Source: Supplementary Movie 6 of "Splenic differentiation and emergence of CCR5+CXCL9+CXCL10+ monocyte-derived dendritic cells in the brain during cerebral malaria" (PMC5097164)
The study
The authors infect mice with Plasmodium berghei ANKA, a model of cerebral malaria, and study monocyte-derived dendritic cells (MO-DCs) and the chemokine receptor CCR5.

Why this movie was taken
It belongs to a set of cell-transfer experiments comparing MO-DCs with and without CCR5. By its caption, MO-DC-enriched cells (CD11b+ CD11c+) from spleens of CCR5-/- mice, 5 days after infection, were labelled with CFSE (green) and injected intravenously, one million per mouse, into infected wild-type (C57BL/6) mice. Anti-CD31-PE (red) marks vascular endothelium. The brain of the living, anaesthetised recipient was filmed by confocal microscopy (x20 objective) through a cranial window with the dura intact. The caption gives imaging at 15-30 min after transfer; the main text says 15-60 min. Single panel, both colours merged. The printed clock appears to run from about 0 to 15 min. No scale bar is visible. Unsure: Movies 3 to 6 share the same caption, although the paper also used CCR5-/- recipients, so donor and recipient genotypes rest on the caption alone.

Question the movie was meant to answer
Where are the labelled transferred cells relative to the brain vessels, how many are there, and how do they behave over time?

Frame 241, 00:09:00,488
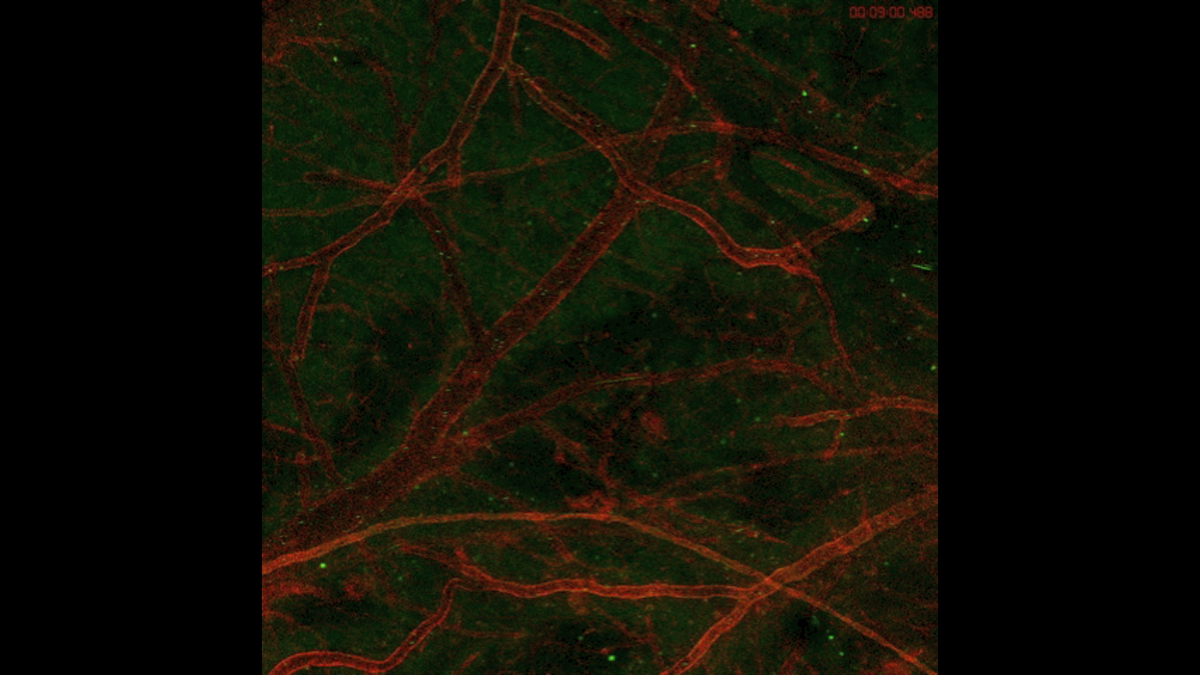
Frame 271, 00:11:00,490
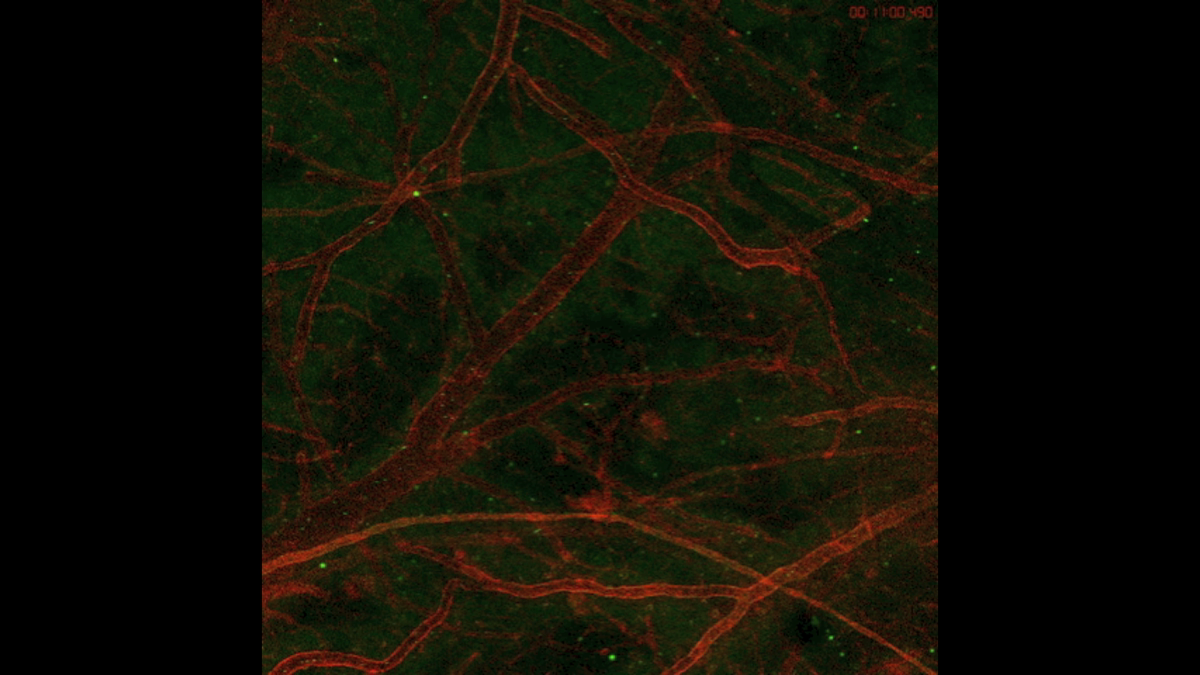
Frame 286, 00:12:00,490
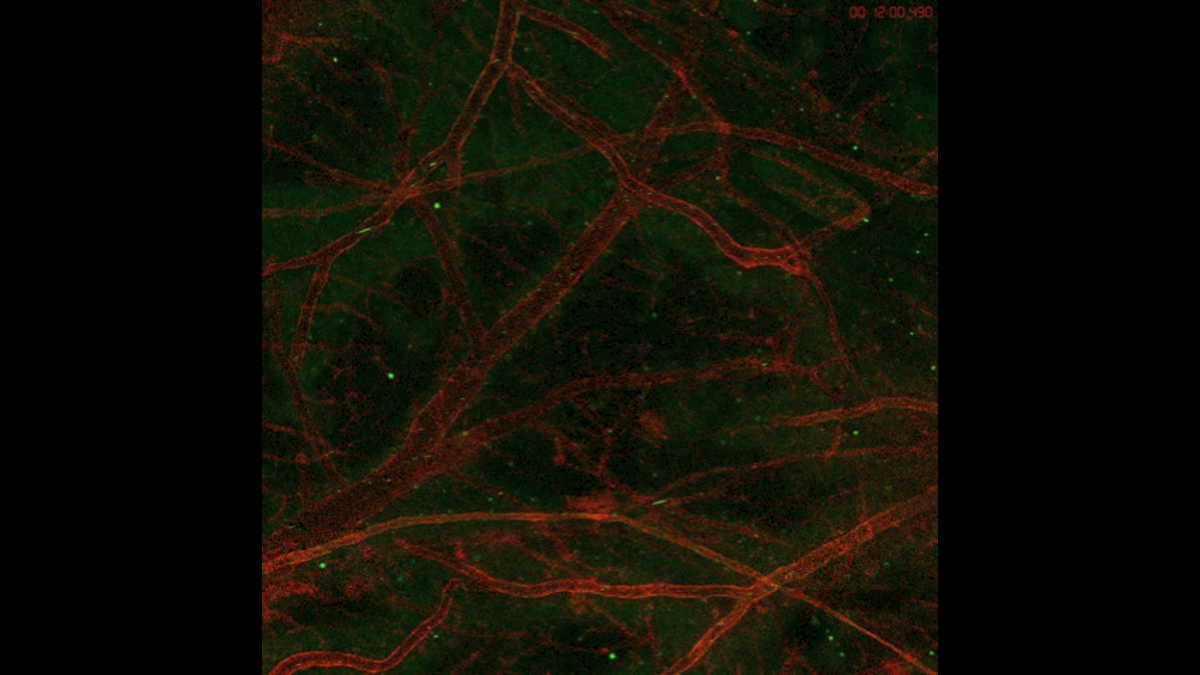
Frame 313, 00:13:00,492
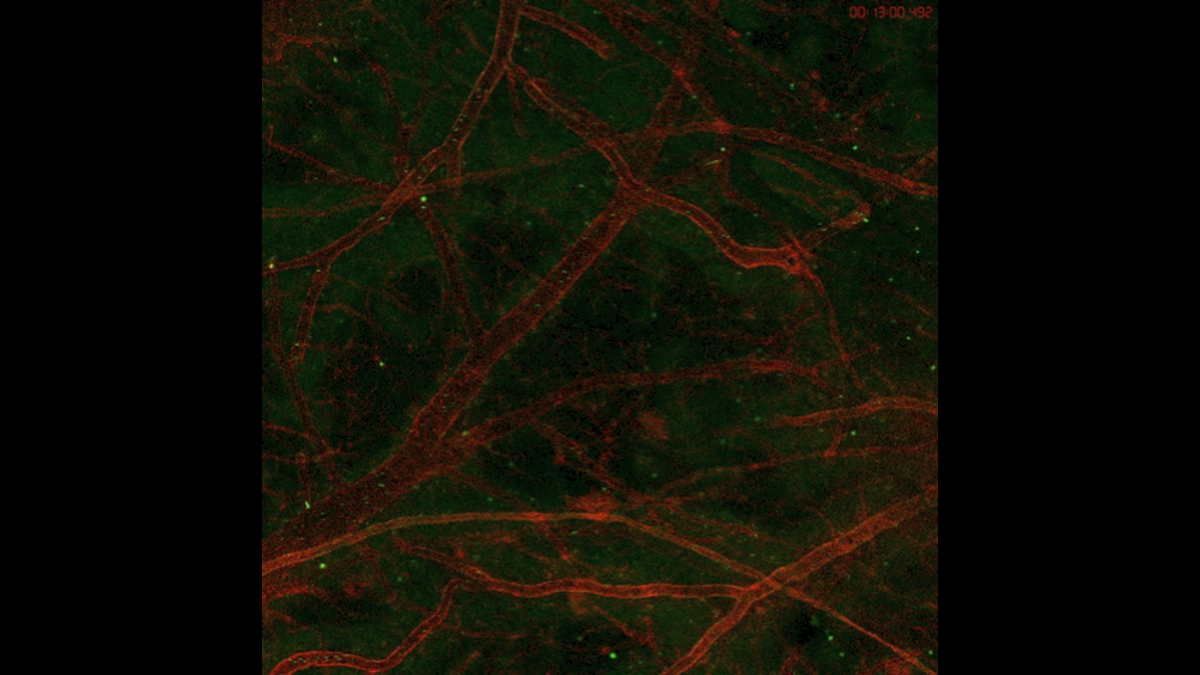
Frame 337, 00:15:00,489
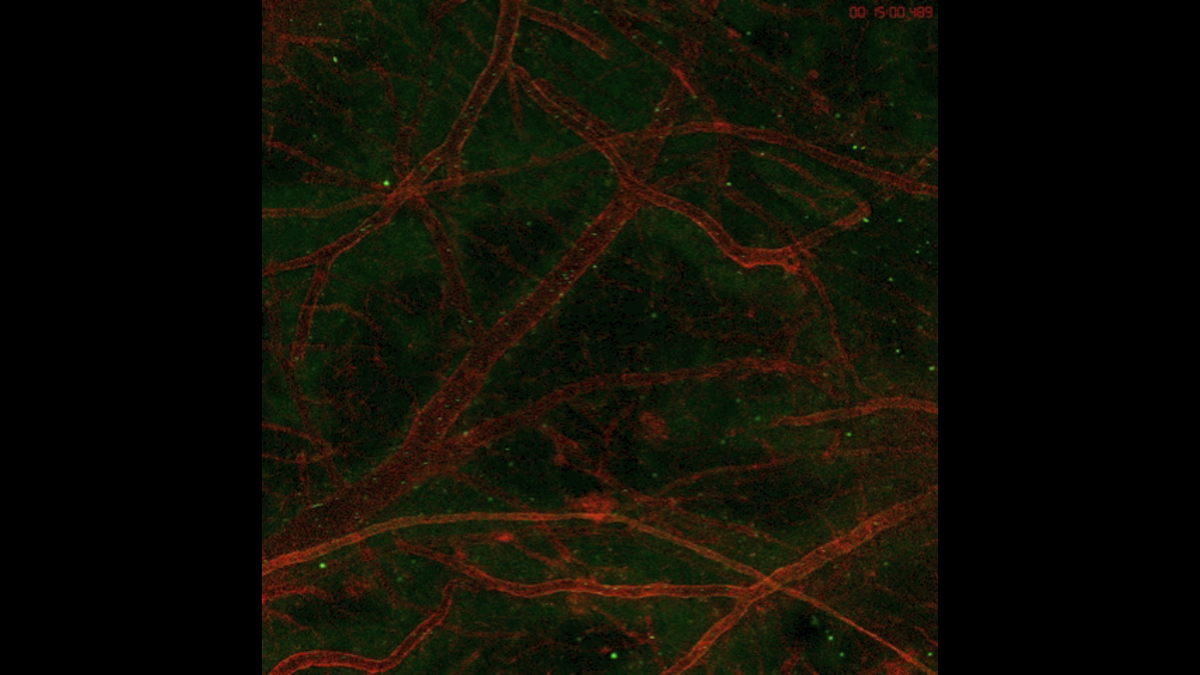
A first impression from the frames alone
A bright CCR5-/- donor cell appears to move back and forth through one vessel crossing. Seen: at 10 min a bright CFSE cell lies beside the descending vessel. At 11 min a similar cell is on the crossing. At 12 min one is back beside the descending vessel, and from 13 to 15 min it advances toward, onto and just past the crossing at similar brightness, a few cell diameters per minute. Known: patrolling monocytes elsewhere crawl on endothelium and turn back, using LFA-1. Inference: if this is one cell, reversal argues against passive downstream slipping and suggests luminal crawling without CCR5. Serial replacement, or a capillary with reversing flow, remains possible at one scan per minute.

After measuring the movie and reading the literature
Possible cell U-turn, or two cells in file
In the brain of one malaria-infected mouse, a bright transferred immune cell seems once to go forward, back and forward again in a tiny vessel, but a fainter spot behind it at the key moment makes two cells passing one after the other the somewhat likelier reading.

The test that would settle this cannot be run: with one scan a minute and no depth, flow or adhesion marker, no one can say that the same cell was seen each time. What follows is one event in one of five distinct movies.

The transferred cells here lack CCR5, the receptor the paper says they need to reach the brain. Did one of them patrol, turning back inside a small vessel?

The spots are real. The movie is 15 scans, one a minute, with at most half a pixel of drift. A compact bright green cell appears at 10 min beside the upper-left venule, lies 28 px further on at the crossing at 11 min, is seen 24 px back at 12 min, and is then 15, 22 and 20 px further forward at successive scans. Averaged CD31 shows a thin vessel under these positions into the crossing. The spot is round, whereas flowing cells are streaked.

The U-turn depends on the 11 min scan alone, and that scan holds a second, dimmer spot on the same vessel, just behind where the bright cell is a minute later. The first reader did not mention it. Linked forward it gives a one-way run of 12, 15, 22 and 20 px. Corridors of the same shape with matched vessel signal hold such a spot by chance in 6% of scans, or in 17% of six-scan runs. This favours a second cell without proving it.

Two cells require the first to leave view within a minute. That is common: four of six comparable bright cells had no match in the next scan, one possibly dimmed by more than half, and one persisted. Against this reading, nothing is seen ahead of the first cell at 12 min, on a stretch where the later cell was visible, and two bright cells in one small vessel within a minute is itself unusual.

Even one reversing cell need not be crawling: oscillating flow would look the same. The scale is unsettled; by Fig. 9d the speed would be about 28-53 um/min, above the roughly 12 um/min quoted for patrolling in microvessels.

No similar event was found in the four other distinct movies, weak evidence given crowding. The paper reports counts only. Monocyte-lineage crawling against flow is published for brain and spinal cord; only the missing CCR5 would be new. My odds: two cells in file 55%, one actively reversing cell 20%, passive to-and-fro 18%.

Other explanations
1. One cell reversing by active luminal crawling: about 20%. For: one bright spot at a time; 10 and 12 min positions 4 px apart; corridor almost empty before 10 min; first cell not found ahead; hairpins known for patrolling monocytes. Against: the dim spot must be coincidence; brightness cannot identify the cell (3309-5210 here; scan-to-scan log-ratio s.d. about 0.05 in stationary cells); speed 15-28 px/min, which is about 28-53 um/min if the Fig. 9d bar applies (field about 1.26 mm, my reading of), above about 12 um/min for microvessels. At 1 um/px it would be close to ordinary; scale unresolved. 
2. One cell carried to and fro by slow or oscillating flow: about 18%. For: small vessel, round cell; needs no adhesion. Against: dim spot again a coincidence; no flow signal either way. 
3. Other mix, such as three objects or a non-MO-DC donor cell (the transfer protocol gives at least 80% purity): about 6%. 
4. Drift, splice or display artefact: <1%.

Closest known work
PMC7062284 (opened), nearest: GFP+ CX3CR1+ cells crawl in brain postcapillary venules of naive mice and can go against flow. Same: monocyte-lineage cells in brain vessels through a craniotomy. Differs: endogenous, no CCR5 deletion, Cryptococcus rather than malaria. 
PMC5332504 (opened): spinal cord CX3CR1-GFP+ cells, about 20% to 35% crawling against flow in EAE. Differs: organ, disease, cells. 
PMC5742122 (opened): review; hairpins and loops, about 12 um/min in microvessels, LFA-1 dependent. 
PMC4102563 (opened): monocytes roll and adhere in brain venules in P. berghei ANKA from day 5-6. Differs: endogenous cells, no reversal in the passages read. 
PMC8485030, PMC3898614: seen in searches only, not opened. 
Left as new if real: only that the cell lacks CCR5 and is a transferred MO-DC; searches 27 and 28 listed no paper on that.

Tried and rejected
Cannot be run on this file: cell identity between scans (needs 1-5 s scans), depth (z-stack), flow direction (plasma dye), adhesion (LFA-1 block). 
Run, against a single reversing cell: second spot at 11 min; matched-corridor chance 6% per scan, 17% in six; loss of comparable cells 4 of 6. 
Run, against two cells: no first cell ahead at 12 min; 1 of 6 comparable cells persisted. 
Inconclusive: brightness identity. 
Rejected: drift; repeated or irregular scans; cell outside a vessel in projection, as the 10-14 min positions follow the thin vessel into the crossing and 15 min lies on the edge of a leftward vessel. 
An earlier uniform-density estimate of 0.11 spots per scan is replaced by the matched one. A check gave no output and was replaced by a check. 
Side note: another cell moved 25 and 33 px between scans from (584,618), then stayed near (608,658) to 15 min.

